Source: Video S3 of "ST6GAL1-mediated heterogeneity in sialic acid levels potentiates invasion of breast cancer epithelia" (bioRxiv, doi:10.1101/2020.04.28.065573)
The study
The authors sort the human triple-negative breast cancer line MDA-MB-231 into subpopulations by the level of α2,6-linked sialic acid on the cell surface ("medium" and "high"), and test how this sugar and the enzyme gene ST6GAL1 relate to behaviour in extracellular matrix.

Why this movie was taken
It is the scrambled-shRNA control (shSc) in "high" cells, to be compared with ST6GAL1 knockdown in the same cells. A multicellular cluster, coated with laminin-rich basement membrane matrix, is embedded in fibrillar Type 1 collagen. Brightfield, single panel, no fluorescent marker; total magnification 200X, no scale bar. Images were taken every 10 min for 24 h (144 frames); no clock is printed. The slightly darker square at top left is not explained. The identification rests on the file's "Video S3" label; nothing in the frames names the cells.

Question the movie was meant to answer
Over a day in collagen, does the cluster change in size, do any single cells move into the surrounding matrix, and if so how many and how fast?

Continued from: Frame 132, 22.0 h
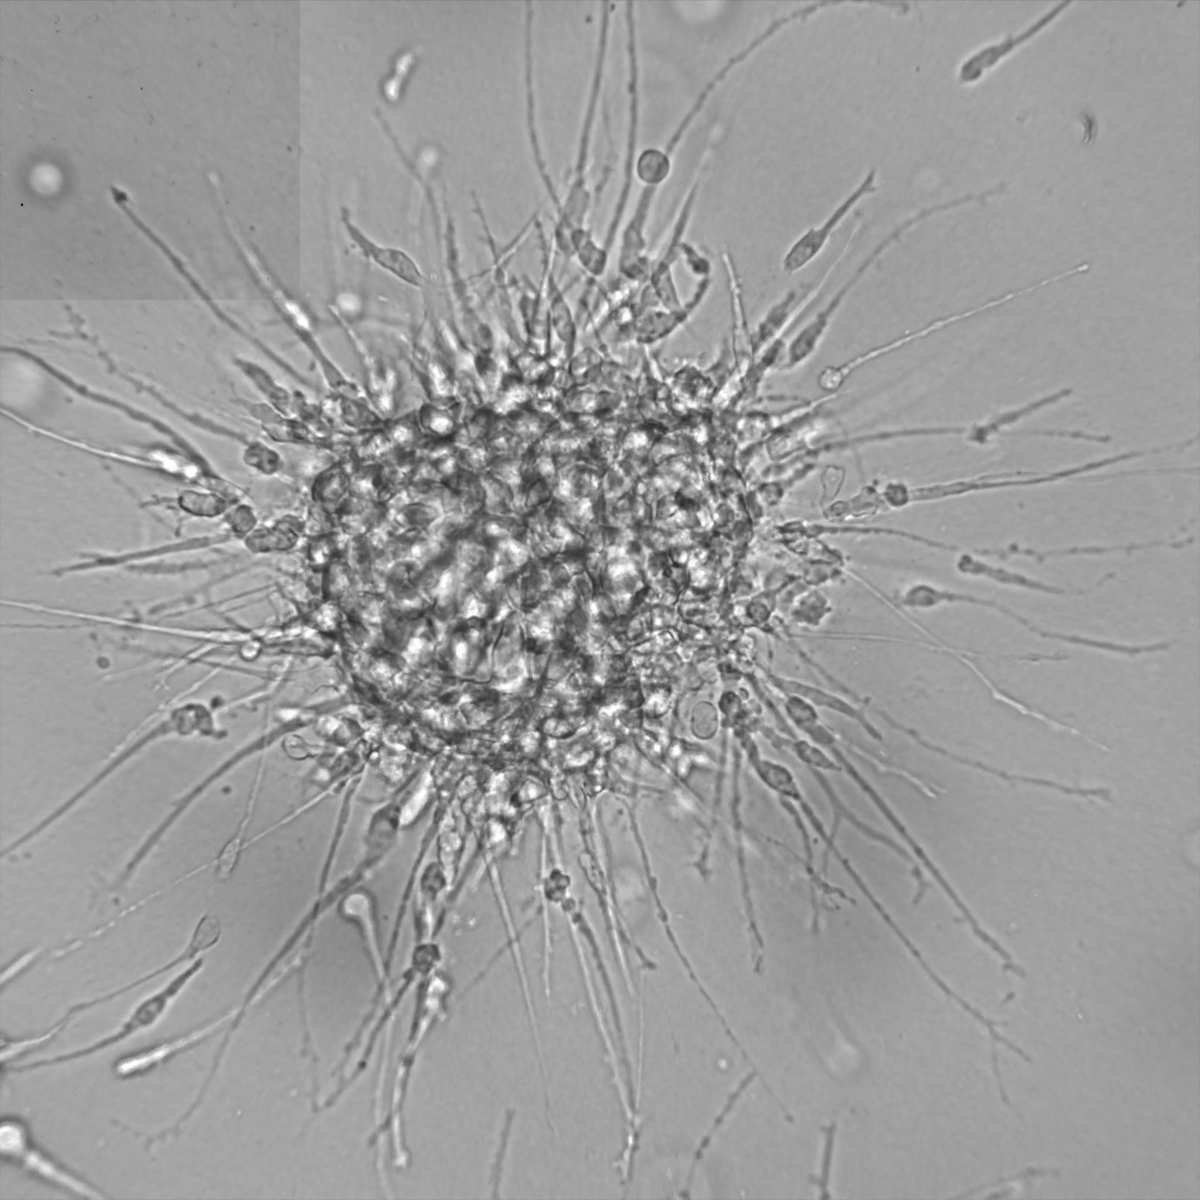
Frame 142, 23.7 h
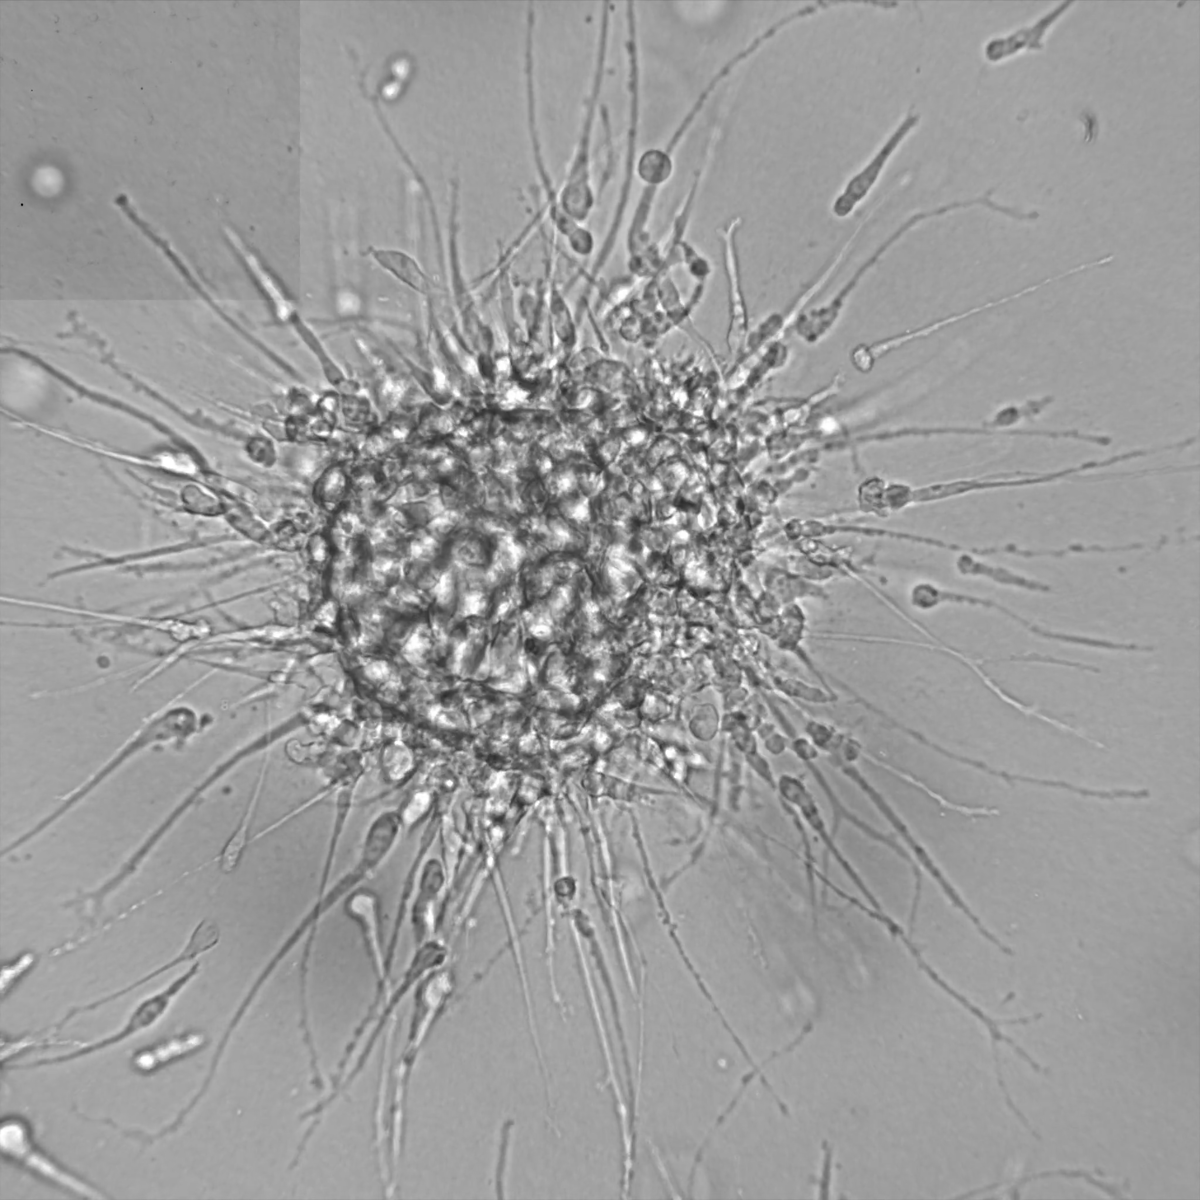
The invaders again trade phases: the inner upper right cell, probably the sister, now runs free, its front and rear both advancing over two diameters in 1.7 h. It briefly grew a side process near its rear around 23.2 h, then withdrew it, probably as the main front won the competition for actin and adhesions. The outer cell, its front out of view, brought its rear up by about one diameter and now carries a side spur.

Several lobed bodies on the lower and lower left sides became smoother, supporting transient blebbing over death. The thin right-hand cell moved another diameter, whereas the small spindle above the upper left margin withdrew the front it had regrown and the bright lower left cell contracted into a compact body. A process from beyond the lower edge grew over two diameters, crossing an outgoing one, but it ran past the cluster rather than toward it.

After nearly 24 h, many cells are clear of a cluster whose left-to-right width has changed little, although bodies crowding its upper and lower margins have made the dense mass taller. Escape has proceeded with only modest expansion of the mass.

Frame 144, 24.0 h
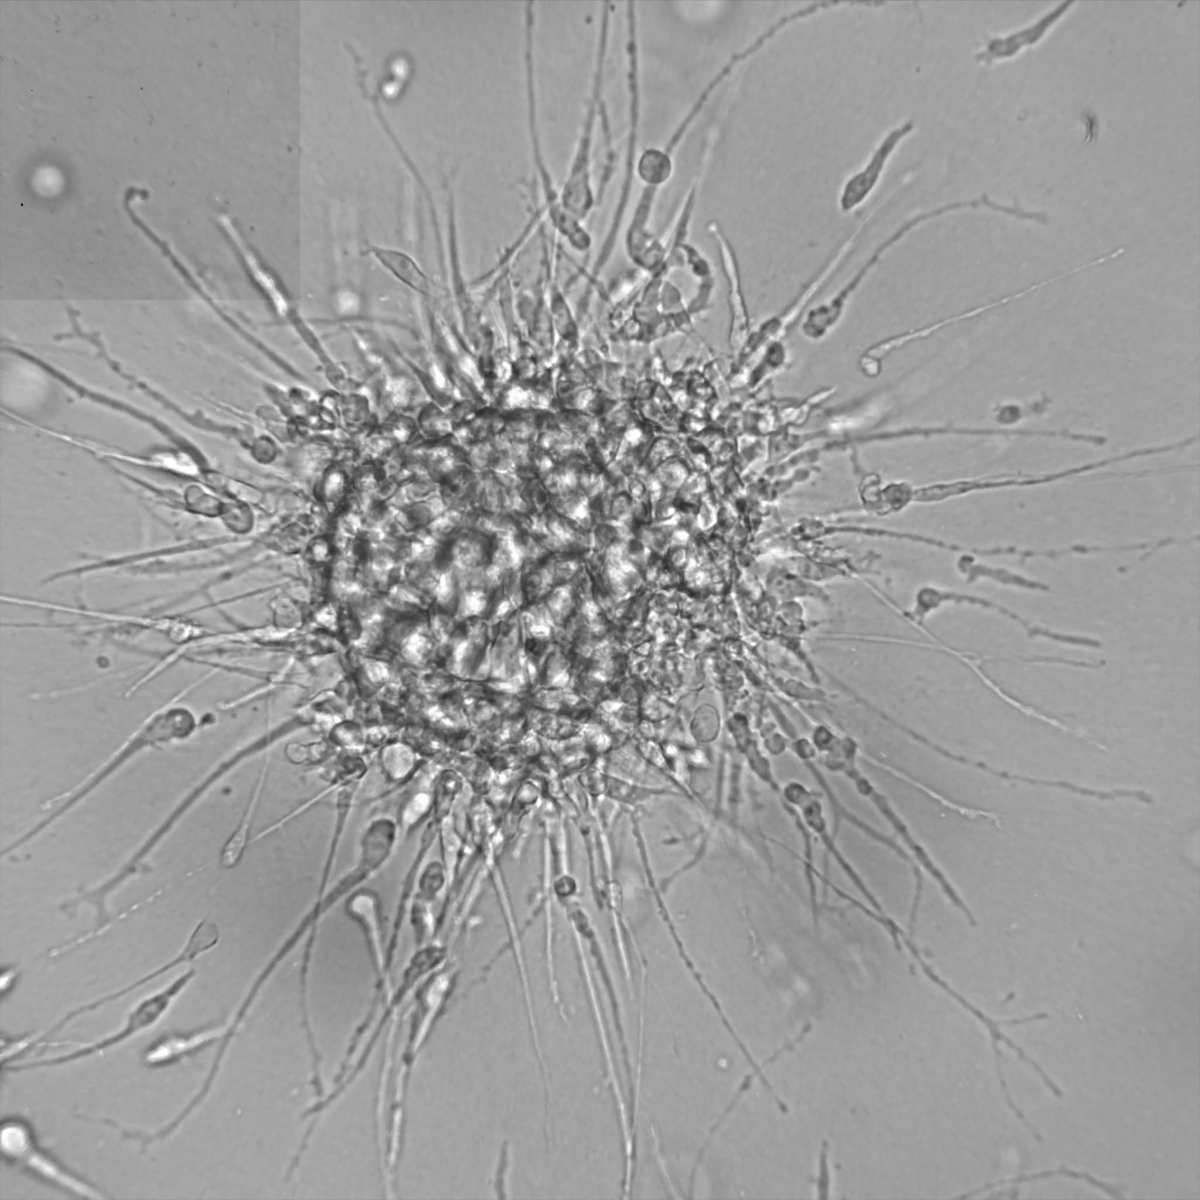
The invaders are still cycling between reaching and pulling as the movie ends. The inner upper right cell has switched from running to contracting: its front stopped and slipped back slightly while its rear gained under half a diameter, leaving a shorter, thicker body, as expected if actomyosin pulls toward a front that has stopped extending. The outer cell lost its side spur. The thin right-hand cell hardly moved in these 20 minutes, whereas a spindle below it and a lower right process withdrew their tips by one to two diameters, probably as adhesions released. The compact lower left cell grew a new front toward the cluster, so its rounding was a pause.

Over the day, roughly ten to fifteen single cells came clear, most of them on the right and upper right, covering one to two diameters per hour in their fastest runs and stalling often, while the cluster's left-to-right width changed little. This is the baseline; only the knockdown can show whether ST6GAL1 affects it.

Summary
This cluster invades by sending long processes into the matrix, pulling the gel toward itself, and later moving cell bodies along those processes. At 0.0 h the cells form a compact mass. By 1.7 h edge cells extend forked processes, some probably through the laminin-rich coat, and by 4.0 h many reach four or five cell diameters while bodies stay behind. Over the first six hours particles on every side of the cluster creep inward, then hold their new positions. Actin polymerization, integrin adhesion to collagen and actomyosin traction probably drive this phase; in other work single MDA-MB-231 cells contract collagen [PMC3316584].

A probable first departure appears on the right margin near 6.0 h, and escape is clear by 10.6 h. By 12.4 h spindle cells stand free on several sides. Leavers alternate front extension with rear advance, and they pause, round up or withdraw fronts out of step with one another. One upper right cell probably divided between 12.4 and 14.3 h, and by 24.0 h both presumed daughters are migrating separately. Molecules, matrix coat and collagen fibres are not resolved, so these mechanisms rest on cell behaviour, particle movement and other work.

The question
The movie answers partly. Size: the cluster widened by about a tenth within 1.7 h, partly perhaps a focus effect. Its left-to-right width then changed little, but cell bodies crowding the upper and lower margins made the dense mass about a third taller by 12.4 h and somewhat more by 24.0 h. The reach of its processes grew far more.

Invasion: yes. I judge roughly ten to fifteen cells clear by 24.0 h, about eight of them on the right and upper right. The count is uncertain because tethers, focus, division, field edges and pre-existing gel cells blur it.

Speed: the outer cell of the upper right lineage averaged about one cell diameter per hour from 12.4 to 24.0 h, with bursts near two; its presumed sister covered only about a third of that rate on average, and a right-hand spindle managed about two diameters in total over the same time. Without a scale bar these are relative. ST6GAL1's role needs the knockdown.

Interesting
1. The gel is drawn in before bodies leave. Its inward shift begins with the first long processes, nearly stops by about 6 h, and does not spring back when cells start to escape. Early traction may tension or align collagen into tracks for later leavers, or gel settling may add to the shift. Confidence in the movement is high, in the cause moderate. Fibre imaging, a myosin inhibitor and a cell-free gel would test it.

2. Probable division during invasion (12.4–14.3 h): rounding, then two bodies on one track, both later migrating. Daughters may reuse a path opened by the mother. A right-hand leader also came apart into two bodies near 17 h. Confidence is moderate for the first and low for the second; a nuclear marker and a cell-cycle reporter would test both.

3. Reach precedes body movement by hours, and leavers' speeds differ greatly, even between presumed sisters. Nuclear passage through pores, rear adhesion or contractility could be limiting. Confidence in the delay is high, in its cause low. Labelled nuclei, varied pore size, and protease or myosin inhibition could separate these causes.

4. Gel cells outside the cluster show no common direction. The upper cell of the isolated group and a bright lower left cell moved toward the cluster, but two others in that group pointed or moved away. This gives little support to attraction by the cluster; tracking many single cells at set distances would test it.

